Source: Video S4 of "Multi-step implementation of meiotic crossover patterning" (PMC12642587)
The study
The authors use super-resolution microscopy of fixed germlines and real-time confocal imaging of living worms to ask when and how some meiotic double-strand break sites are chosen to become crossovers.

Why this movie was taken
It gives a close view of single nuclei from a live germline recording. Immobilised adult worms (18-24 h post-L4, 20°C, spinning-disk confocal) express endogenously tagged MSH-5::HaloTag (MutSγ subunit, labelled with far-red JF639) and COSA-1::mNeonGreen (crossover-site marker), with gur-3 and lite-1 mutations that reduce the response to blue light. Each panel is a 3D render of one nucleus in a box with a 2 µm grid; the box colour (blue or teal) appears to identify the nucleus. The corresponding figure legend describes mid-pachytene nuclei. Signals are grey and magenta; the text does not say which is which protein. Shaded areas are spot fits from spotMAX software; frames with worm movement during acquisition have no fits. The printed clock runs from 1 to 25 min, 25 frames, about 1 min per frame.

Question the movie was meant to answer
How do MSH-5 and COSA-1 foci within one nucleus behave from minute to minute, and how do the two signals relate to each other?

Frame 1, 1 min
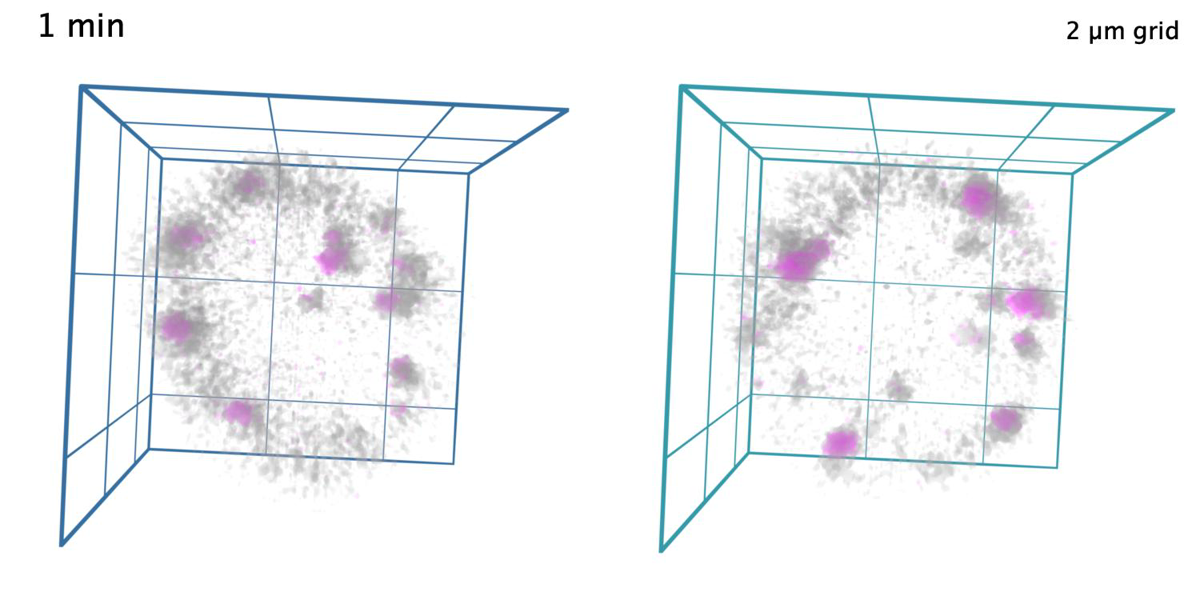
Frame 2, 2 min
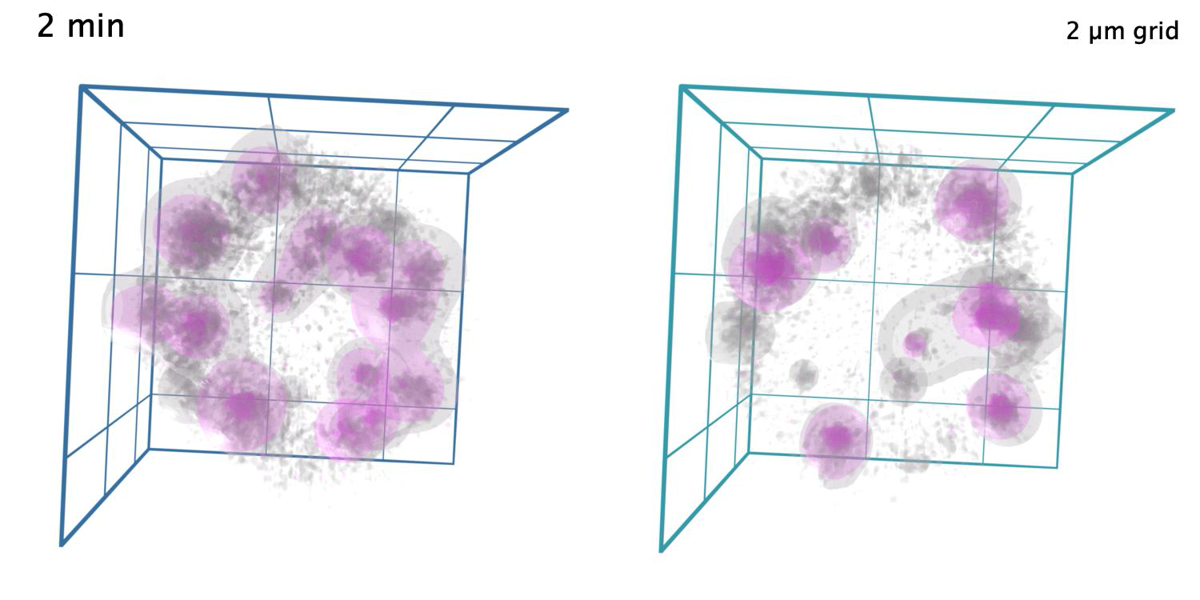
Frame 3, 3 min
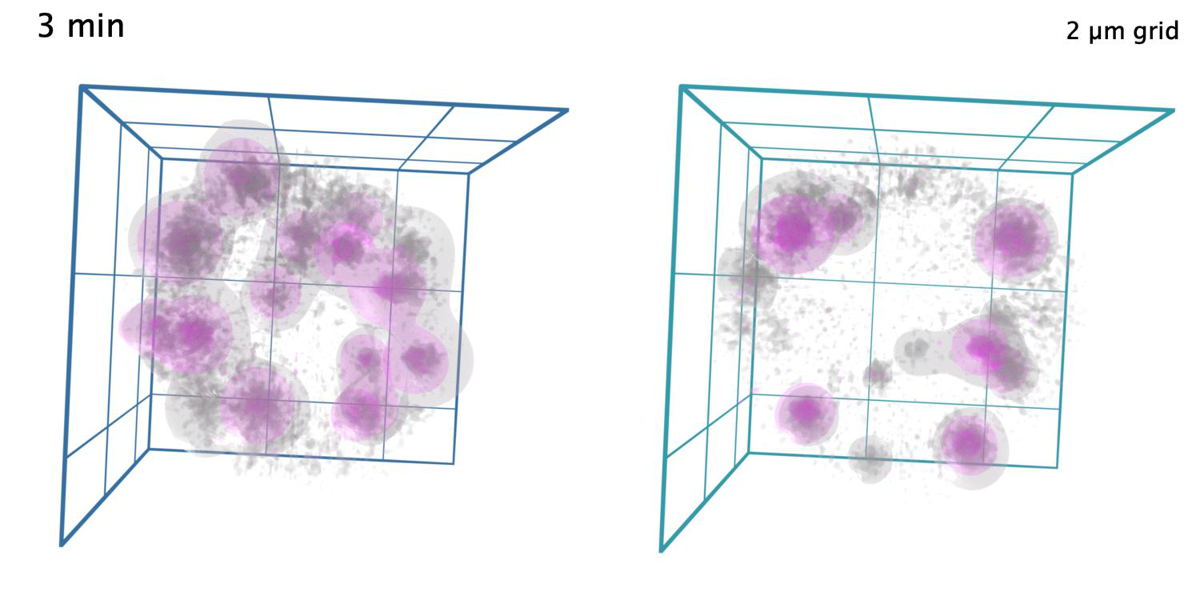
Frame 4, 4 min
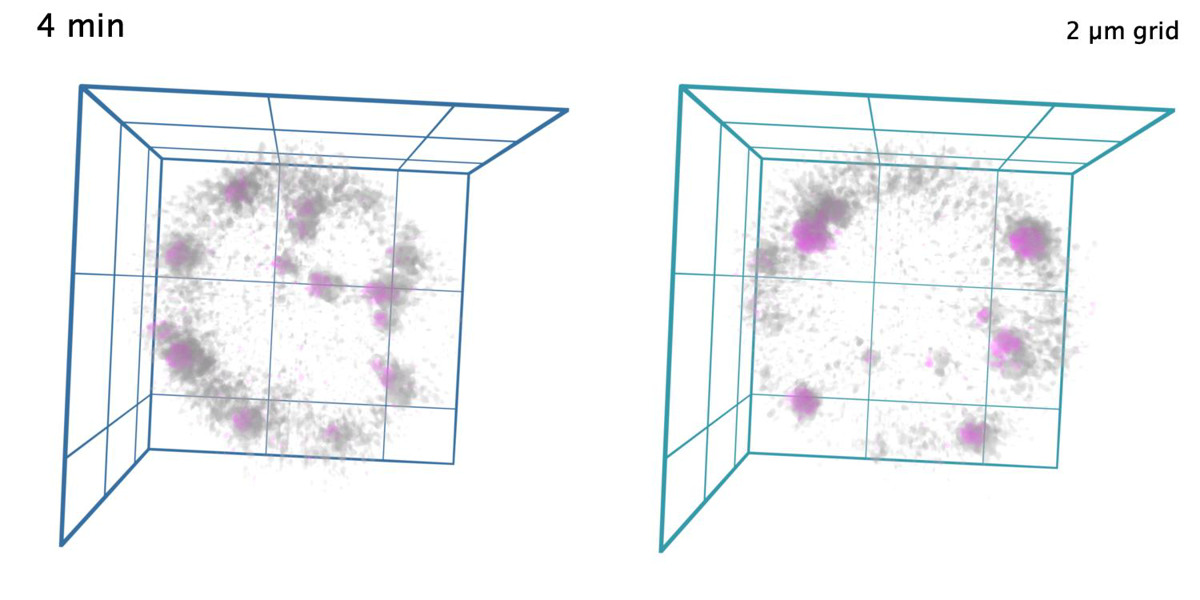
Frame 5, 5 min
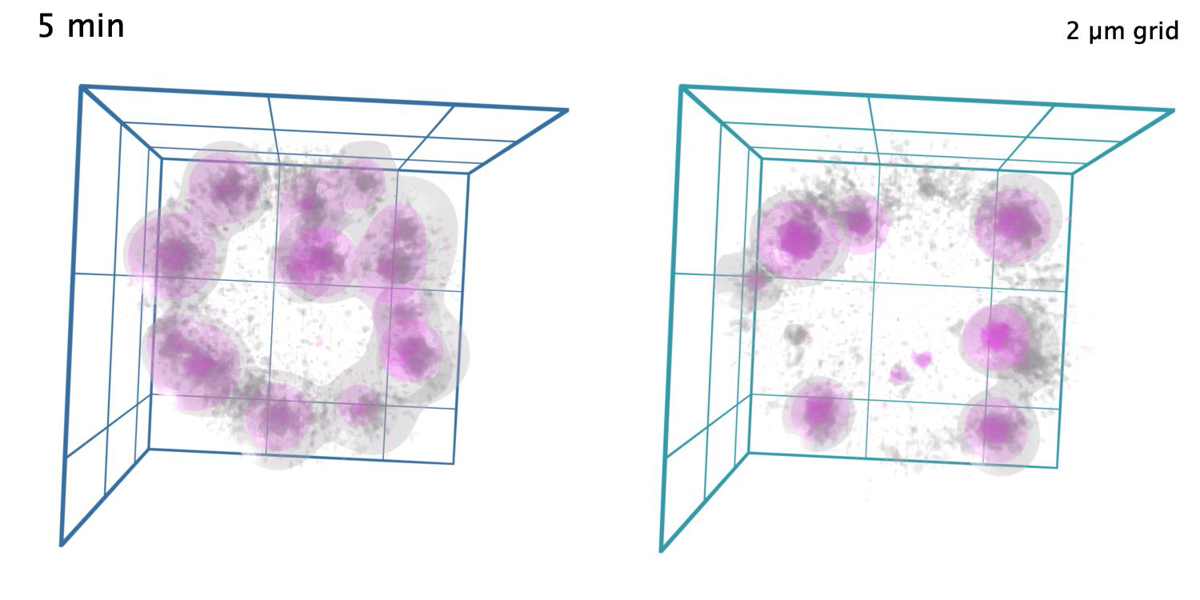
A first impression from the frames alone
Two nuclei in one recording hold different occupancy states: six stable compact foci versus about 8-12 flickering ones. Seen: the teal-boxed nucleus keeps six strong compact foci for almost the whole movie and little else. The blue-boxed nucleus has about a dozen fitted compact foci at most times, many weak, and they lose and regain signal from minute to minute. Its broader marker also occupies more of the rim. Neither nucleus changes state in 25 min. Known: six matches one crossover site per chromosome pair. Inference: if the compact marker is COSA-1, designation looks like two regimes, a flickering state with more sites than chromosome pairs and a settled state. The switch is either slower than this movie or rare and abrupt. Foci in the settled nucleus also look brighter, as if a similar amount of protein were shared among fewer sites.

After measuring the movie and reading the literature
Younger nucleus flickers while older nucleus holds six
Two worm egg-precursor nuclei filmed side by side look different because one is further along: the younger has many dim, changeable crossover-marker dots and the older has almost settled on six bright ones, a progression the paper already plots.

Each C. elegans meiotic nucleus must settle on one crossover site for each of six chromosome pairs. The first reader saw one nucleus with six strong compact foci and another with about a dozen weak, flickering ones, and proposed two regimes sharing a similar amount of protein.

Three tests that the proposal needs are missing: lifetimes of single foci, raw total protein, and a nucleus filmed through the change. What follows rests on display-scaled video of one germline.

The compact magenta marker is COSA-1, and the paper places the blue nucleus about 5 h and the teal about 2.5 h before late pachytene. I measured the same nuclei in Video S3. With weak spots excluded, teal holds 6.2 foci (variance 0.3) while blue varies (4.4, variance 2.5). With weak spots included, the two have the same count and variance in the first 12 frames (7.9, 1.6 and 1.7). The firmer difference is evenness: teal has six similar foci clearly above the seventh; blue has a graded series. Teal dimmed to blue's average keeps six steady foci, but flickers like blue when all its foci sit at the detection limit. Some of blue's flicker in these counts is therefore detection; how much is true COSA-1 turnover cannot be separated here.

Two parts fail. Teal begins with one or two weak extra foci that fade, and it has 2.3 times blue's focal COSA-1, so a fixed amount is not simply shared among fewer sites.

Position explains the pair best. A clean six-focus profile appears in 6 of 19 tracked nuclei: none of the 8 distal ones and 6 of 11 further along. Brightness is graded across the 19. Evenness is less so: only 2 of 19 fall between the extremes, so a steep change is not excluded. Teal's neighbour at the same position is still uneven, so nuclei do not advance in step.

The paper reports this. It plots counts, intensity and variance for these nuclei and many more (Figs 2, S3), dim and bright, blinking and persistent foci (Fig. 3), and brightening after the count reaches six (Fig. S4). It notes early-bright nuclei and finds no sign of redistribution between neighbours. Earlier fixed-tissue work described the same stages.

What remains is one nucleus whose six foci brightened before its last extra foci went: a lead already allowed by the paper's mixed nuclei.

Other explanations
1. Dimness and detection threshold make blue look flickery: partly true. Dimming teal to blue's mean does not reproduce blue (variance 0.2 against 2.7), but putting all teal foci at the threshold does (variance 2.1-2.3). As the whole explanation about 0.07, because evenness and brightness also differ; as a contributor, likely.
2. Fixed COSA-1 shared among fewer sites: contradicted in this one pair by 2.3-fold more focal COSA-1 in teal, by Figs 2E and S3C, where per-focus intensity rises far more than number falls, and by no negative correlation between neighbours in Fig. S7. About 0.02; soluble protein was not measured.
3. Two discrete states with a fast switch: not excluded. The 7th/6th ratio has few intermediates (2 of 19) and Fig. 3C shows a rapid fall in number; but brightness is graded and Fig. 3C has nuclei with dim and bright foci. No nucleus was seen to switch from blue-like to teal-like. About 0.2. This would still be the progression above, only steeper.
4. Photobleaching: blue's top six fall 0.9 units/min from a mean of 45, so it can thin blue late; Fig. S8 reports stable counts for 40 frames, and brightness and evenness differ from the start. About 0.03 as the main cause.

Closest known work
Nearest: PMC12642587 (source, opened): same nuclei and same contrast, plotted. Nothing of substance is left as new.
PMC9998088 (passages opened): fixed germlines with three COSA-1 stages, variable dim foci, brighter and more abundant foci, then one bright site per chromosome pair. Same order; no minute-scale dynamics.
PMC5906097 (passages opened): about 10-20 MSH-5 foci by mid-pachytene, then six COSA-1 foci; fixed.
PMC9428702 (passages opened): COSA-1::mCherry, six foci in late pachytene; no flicker in the passages read.
PMC13192651, PMC11077092: abstracts only.

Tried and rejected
Automatic counting of magenta in S4: shading and speckle dominate. Threshold segmentation of S3: broke up as MSH-5 faded, replaced by tracked discs. Rising focus brightness in teal: not used, since fading grey overlay unmasks magenta and all brighter nuclei rise. My first statement that brightness and evenness show no gap between states: narrowed to brightness, because the 7th/6th ratio has few intermediates. My first comparison of variances at different thresholds: replaced by same-threshold values. Per-focus lifetimes: not attempted.

